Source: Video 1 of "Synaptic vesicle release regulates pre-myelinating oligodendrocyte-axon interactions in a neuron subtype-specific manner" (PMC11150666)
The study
The authors film the thin process extensions of pre-myelinating oligodendrocytes next to individually labelled axons in the spinal cord of living zebrafish larvae, and test whether synaptic vesicle release affects how processes and axons interact.

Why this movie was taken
It is an example from the control condition, in larvae 3 days post-fertilization, paralysed with a neuromuscular blocker and without vesicle-release blockade. Magenta is sox10:mRFP, labelling oligodendrocyte processes; green is membrane-tethered EGFP in scatter-labelled phox2b+ reticulospinal axons. Three stacked panels show the same field: merge (top), magenta only (middle), green only (bottom). The paper scores magenta-green overlap in the same z-plane as an interaction; white arrows, if present, mark such overlap. Lateral view, anterior left, dorsal up. Images were taken every 1.5 min; the printed clock (read as min:s) runs from 00:00 to 58:30. Scale bar 2 µm. Which of two similar control videos this file is was inferred from file order.

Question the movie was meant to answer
How do oligodendrocyte processes behave over time where they meet a reticulospinal axon?

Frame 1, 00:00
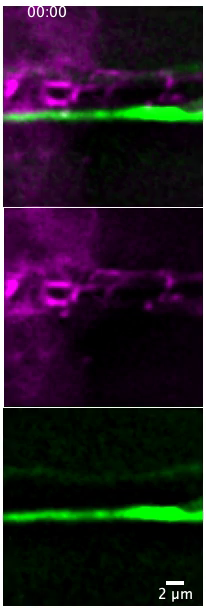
In this stretch of larval spinal cord, oligodendrocyte-lineage cells are choosing which axons to wrap. Before myelinating, such cells are known to extend and withdraw fine, actin-driven processes for hours, and only some contacts become sheaths. Vesicle release helps set that choice on reticulospinal axons, which carry fewer sheaths when release is blocked [PMC4906267]. This control larva keeps release intact while paralysis removes movement, so the movie can show how long processes stay at a reticulospinal axon and whether they return to the same places.

At the start, one strongly EGFP-labelled axon runs lengthwise through the field, about 1 µm thick anteriorly and widening posteriorly into a swelling several micrometres long, perhaps a varicosity or the base of a branch. A second, fainter axon lies dorsal to it. The mRFP-positive processes form a fine network mostly between the two. One makes a bright closed loop, which could be crossing processes or an early wrap around an unlabelled axon, since labelling is sparse. Two candidate contacts are present: a small mRFP spot overlaps the axon just ventral to the loop, and a small tip overlaps the dorsal edge of the swelling. Overlap at this resolution shows closeness, not adhesion or a synapse. Diffuse anterior mRFP probably comes from neighbouring or out-of-focus membrane, making overlap there less certain.

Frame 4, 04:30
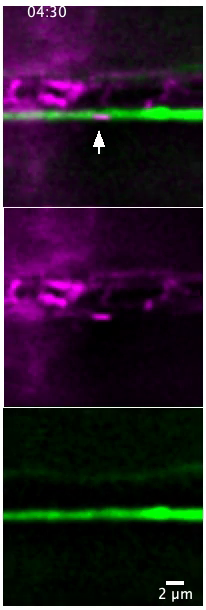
The oligodendrocyte processes are sampling the axon, losing one contact, keeping another and making a third within minutes. The mRFP spot that overlapped the axon below the loop is gone by 01:30, so that candidate contact was brief, or its tip left the imaged plane. At 04:30 a bright segment nearly 2 µm long lies along the ventral side of the axon, about 4 µm posterior to the lost spot, and the authors' arrow marks it as an interaction. It was not evident at 03:00. A faint mRFP strand leads to it from anterior, so a process has probably extended along the axon, although one swinging into the plane would look the same.

The small tip at the swelling stays on its dorsal edge at every time point to 04:30, overlapping it slightly. It is unmarked, but shows that neighbouring contacts differ in how long they last. The loop keeps changing shape and briefly sends out a posterior projection, which favours mobile, crossing processes over a settled wrap. The swelling itself shortens and thins, perhaps from membrane redistribution or a focal shift.

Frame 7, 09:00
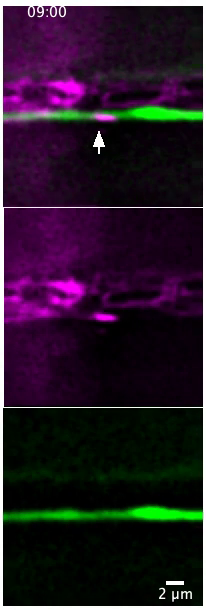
The oligodendrocyte process is now holding its position on the axon, unlike the contact lost by 01:30. The arrowed mRFP segment appears at every time point from 04:30 to 09:00, lengthening from about 2 to nearly 3 µm by 07:30 and then shortening slightly. By 07:30 its anterior end tilts dorsally across the axon, and the faint strand still leads to it. One end may therefore be anchored while the process keeps remodelling, perhaps through actin turnover and adhesion; overlap cannot show either. There is no sign of it spreading into a longer sheath.

The tip that had stayed on the swelling's dorsal edge leaves it by 06:00, when it stretches obliquely away. By 09:00 a thin strand about 6 µm long lies there, parallel to the axon but dorsal to it. A process has probably extended through the gap, or swung into the plane, without lasting overlap. The loop also keeps reshaping, so the arrowed contact stands out as the one that is held within a mobile network.

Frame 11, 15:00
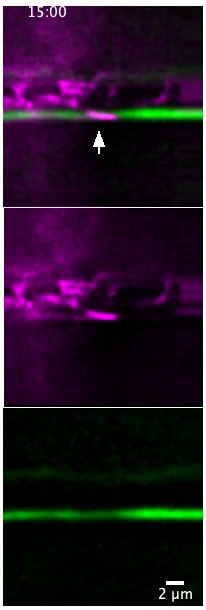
The oligodendrocyte process has kept its place on the axon while its length there changes. The contact is present at every time point, about 10 min since it was first marked. It shortens to roughly 2 µm at 10:30, then re-extends to more than 3 µm by 13:30 and stays near that length at 15:00. The later gain is mainly at its anterior end, which again tilts dorsally across the axon. A held site with a growing and shrinking end would fit local adhesion plus actin turnover, though small focal shifts could also change its apparent length. It is not clearly becoming a sheath.

Its neighbours are less stable. The thin strand dorsal to the swelling fades and gives way to short, hooked processes, and the loop breaks into separate pieces, further weakening the early-wrap reading. Anteriorly, mRFP overlaps the axon throughout, with a local peak at 12:00 and again at 15:00, but within diffuse signal that makes contact there uncertain. The axon swelling flattens from about 1.5 to 1 µm across without moving consistently in either direction. Varicosities on other larval zebrafish axons inflate and deflate within minutes [PMC11661087], although focal drift could also shrink this one.

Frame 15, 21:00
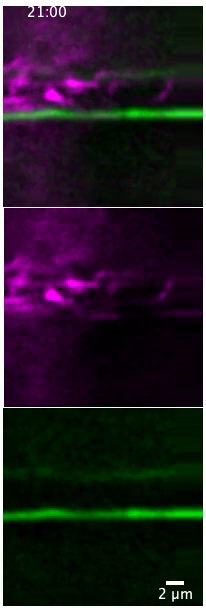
The oligodendrocyte process has let go of the axon after holding this site for about 15 min. The contact shortens from just over 3 µm at 15:00 to about 2 µm at 18:00, leaves a dimmer remnant near 1 µm at 19:30, and is no longer marked at 21:00. Only a very faint mRFP line remains alongside the axon, too weak to count as a clear contact.

Because the loss is stepwise while the axon stays in view, withdrawal is more likely than a sudden focal jump, though the process could have tilted out of plane. Shrinkage is mainly from the anterior end, and at 19:30 a thin strand appears to run down to the remnant from the dorsal network. Both argue against a posterior tip simply reeling back along the anterior strand, so that strand is less secure as the contact's source. Actin disassembly and weakened adhesion could underlie the release, but neither is visible here.

Nearby, the network gathers into two compact, bright pieces dorsal to the axon, without clear overlap. The axon stays continuous, so losing the contact causes no obvious damage.

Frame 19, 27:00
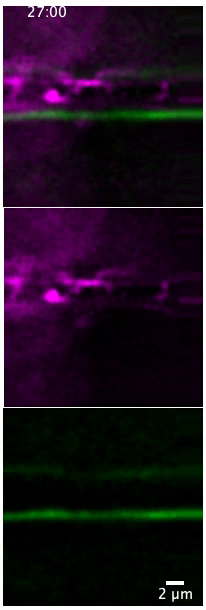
The oligodendrocyte process completes its release, and no lasting contact replaces it by 27:00. The faint remnant along the axon is still there at 22:30, when a thin strand again appears to run down to it from the dorsal network, and both are gone by 24:00. Seen twice, at 19:30 and 22:30, this link suggests the contact was fed at least partly from the dorsal side. Release therefore finished between 22:30 and 24:00.

A very dim mRFP spot lies just ventral to the axon at 27:00, about 2 µm anterior to the middle of the former contact. It might be a returning tip, but it is too weak to call a new contact.

Off the axon, the network keeps remodelling at different rates. The more dorsal bright piece draws out into a thin strand several micrometres long by 25:30, while its ventral neighbour stays almost in place as a compact blob, perhaps a branch point or a process seen end-on. The bright axon has fallen to less than half its starting EGFP signal, whereas the fainter axon is about as bright as at 00:00. Uniform bleaching is therefore an incomplete explanation; focal drift or redistribution of axonal membrane could contribute.

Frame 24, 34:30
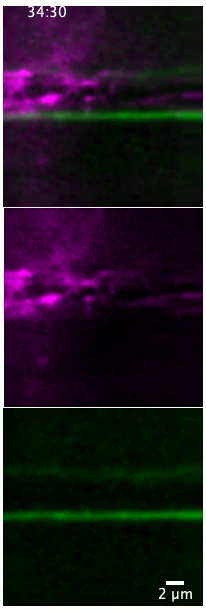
An oligodendrocyte process appears to reach the axon again by 34:30, after several minutes of probing dorsal to it. A small mRFP spot appears between the dorsal network and the axon at 33:00, and at 34:30 a short stalk runs from it onto the axon's dorsal edge, about 1.5 µm anterior to the middle of the earlier contact. It is dim and unmarked, so this is a touch at most. At 33:00 the axon itself sends up a faint, slanting EGFP-positive projection about 2 µm long beside that spot, seen only once; it could be a filopodium meeting the process, or chance proximity. The dim spot ventral to the axon recurs until 30:00 without brightening, then is lost.

The most stable piece of the network, the compact blob, tilts and stretches by 31:30, dims at 33:00, then brightens with the opposite slant. This favours a process turning through the imaged plane over a fixed branch point, although membrane moving into and out of a bulge could look similar.

Anteriorly, a strand several micrometres long brightens along the axon's dorsal edge at 30:00 and blurs by 33:00, with uncertain overlap in the diffuse mRFP. Posteriorly, the hooked process gives way to a thin, oblique strand between the axons.

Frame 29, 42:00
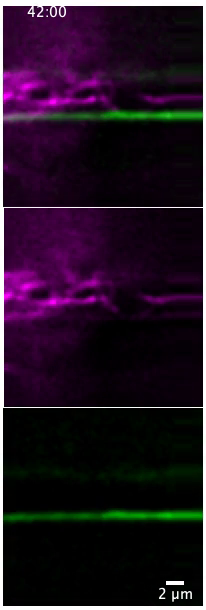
The oligodendrocyte processes keep touching the axon briefly, but none yet settles on it as the earlier contact did. The stalk that reached the axon's dorsal edge at 34:30 is still there at 36:00 and lost by 37:30, so it touched for at least 1.5 min before withdrawing or leaving the plane. Its spot of origin lengthens along the axon, and by 42:00 joins the compact blob in a near-continuous strand with open loops dorsally. The blob is therefore probably part of a branching or crossing network rather than an isolated process.

At 39:00 a dim, thin strand overlaps several micrometres of the axon posterior to the stalk's site, then fades by 40:30; it is unmarked. Over the same minutes a fine tip just dorsal to the axon appears to shift posteriorly by about 1.5 µm, reaching the axon's dorsal edge at 42:00. At about 0.5 µm per minute this would suit a process searching along the axon, if it is one tip throughout.

Another process comes into view from 40:30 about 6 µm ventral to the bright axon. Posteriorly, a process briefly slants toward the axon at 39:00, then lies mostly parallel to it. Anterior overlap strengthens around 39:00, within diffuse mRFP, so contact there remains uncertain.

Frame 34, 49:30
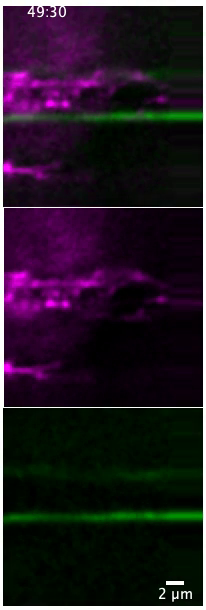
The oligodendrocyte processes make a stronger but short overlap with the bright axon, probably about 3 µm posterior to the released contact. The fine tip seen at 42:00 loses its clear outline by 43:30, when only faint mRFP lies along the axon farther posterior. By 45:00 a bright segment between 2 and 3 µm long overlaps the axon, and at 46:30 a strand slants toward it from the dorsal network. This supports a process descending and spreading briefly along the axon. By 46:30 the overlap has fallen to less than half its brightness, and it stays dim through 49:30, with no arrow marking it. Contact may be weakening, or the process may lie partly out of plane. An axonal bulge coincides with the overlap at 45:00 and is gone by 46:30; the membrane change could be unrelated.

A smaller spot also overlaps the axon near the old contact site at 45:00 and more strongly at 48:00, but not at 49:30, so that stretch is being touched again too.

Dorsally, processes arch around a dark space and come close to the fainter axon, while the network's ventral strand condenses into two spots. The process about 6 µm ventral to the bright axon reaches roughly 8 µm in length by 46:30, then shortens, consistent with rapid probing, or with it tilting through the imaged plane.

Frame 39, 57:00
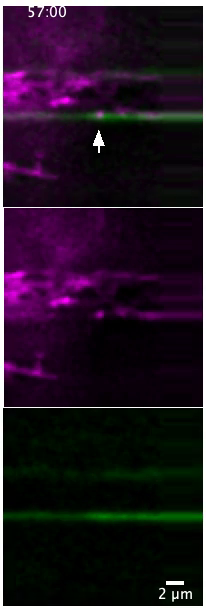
The oligodendrocyte processes make another contact with the bright axon, 3–4 µm anterior to the overlap seen at 49:30. A faint overlap returns near the old site at 51:00, and the authors mark a slanted segment of up to 2 µm just posterior to it from 52:30. This brightens to a compact spot on the axon's dorsal edge at 54:00, lengthens slightly at 55:30, then shrinks to about 1 µm at 57:00, having shifted about 1 µm anteriorly. It falls on the same few micrometres of axon as the contact released between 21:00 and 24:00, but on the dorsal edge rather than the ventral side. Return to a favoured stretch through local axonal cues is possible, though repeated sampling from the nearby dorsal network could do the same.

The more posterior overlap strengthens again at 51:00 to about 3 µm, as bright as at 45:00 but slightly farther posterior, and has shrunk by 52:30 to a compact spot with a dim remainder. It thus comes and goes rather than being held; from 54:00 it lies too close to the edge of the recorded area to follow well.

The ventral process thins and extends past 10 µm by 54:00, then shortens and shows a small dorsal side branch at 57:00, as expected of continued probing. No sheath-like spreading is visible.

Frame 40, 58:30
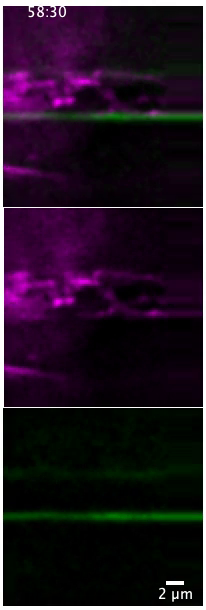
The oligodendrocyte process gives up its second marked contact as the movie ends. The compact mRFP spot on the axon's dorsal edge is gone at 58:30 and the authors' arrow with it, so this contact was marked for about 4.5 min, against roughly 15 min for the first. A strand runs clearly from the dorsal network to the axon's edge, a little over 1 µm posterior, near where this contact lay at 52:30, and faint mRFP runs along that edge. The tip may have slid or re-extended rather than fully withdrawn, but a slight tilt out of plane could look similar. About 4 µm farther posterior, a separate unmarked spot overlaps the dorsal edge, so the axon is still being touched.

The ventral process loses the stalk of its side branch within one interval while its shaft remains, consistent with small protrusions turning over faster than their parent process; a dim spot left near the branch tip means tilting is also possible.

Over the hour, processes touch, hold for minutes and let go, probably revisiting the same short stretch of axon, with no visible sheath. This control alone cannot show whether vesicle release guides those visits.

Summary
Pre-myelinating oligodendrocytes survey axons with thin, motile processes before committing membrane to a sheath. Other work attributes this motility to actin turnover, and contact stability to adhesion and axonal signals; none of these is labelled here. In this paralysed larva with vesicle release intact, a brief overlap with the bright axon at 00:00 was gone by 01:30, and a tip on the axonal swelling left between 04:30 and 06:00. A process then occupied one site from 04:30, changed length between about 2 and 3 µm, and shrank away between 18:00 and 24:00, apparently linked to the dorsal network. Processes kept remodelling dorsal to the axon, with a short touch at 34:30–36:00 and a dim overlap at 39:00. A more posterior overlap was bright at 45:00, faded, and was bright again at 51:00. A second marked contact, on the same short stretch as the first but on its dorsal edge, lasted from 52:30 to 57:00; at 58:30 that spot was gone, while other processes still met the axon farther posterior. The axon remained continuous and no sheath-like spreading appeared. Some apparent arrivals and losses may be movements through the imaged plane.

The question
Processes meet the axon transiently and repeatedly. One contact held for about 15 min while changing length (04:30–19:30; see 15:00), then was lost (27:00). A later one lasted about 4.5 min (52:30–57:00) on the same few micrometres of axon, and other overlaps were briefer, intermittent or unmarked. By 58:30, processes were still close to the axon without an evident sheath. The movie answers the question partly: it shows dynamic, variable contact, but at one axon stretch, for one hour. It cannot show adhesion, synapse formation, whether the same process returned, or whether vesicle release influenced contact. That last point needs the blocked condition.

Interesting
First, marked contacts recur at one stretch of axon. In other zebrafish work, oligodendrocytes ensheathed the same axonal domain two to three times on average before any stable sheath formed, independently of neuronal activity, counting ensheathments from about 2 µm long [PMC10198724]. The first contact reaches that length, but a single plane cannot show wrapping, so it could be simple touching. A local cue or limited reach from the dorsal network could explain the return. Confidence is low to moderate. Volumetric imaging, with contacts mapped against randomized positions and a presynaptic marker, would test it.

Second, the large axonal swelling present at 00:00 has flattened by 15:00 and is absent by 27:00, spanning the first contact. Axon calibre in other zebrafish neurons changes within minutes [PMC11661087], and moving cargo or membrane could explain this. The bright axon also dims strongly while the fainter one barely changes, which uniform bleaching would not produce but focal drift could. A link to contact is speculative, and confidence in a real shape change is moderate to low. Faster volumetric imaging with cytosolic and organelle markers could separate these, comparing contacted and uncontacted stretches.

Third, most processes remain in the strip between the two labelled axons, although a ventral process appears from 40:30. Unlabelled axons may form tracks that guide them. The pattern is fairly clear, its cause uncertain. Labelling all axons, or ablating selected ones, would test guidance.

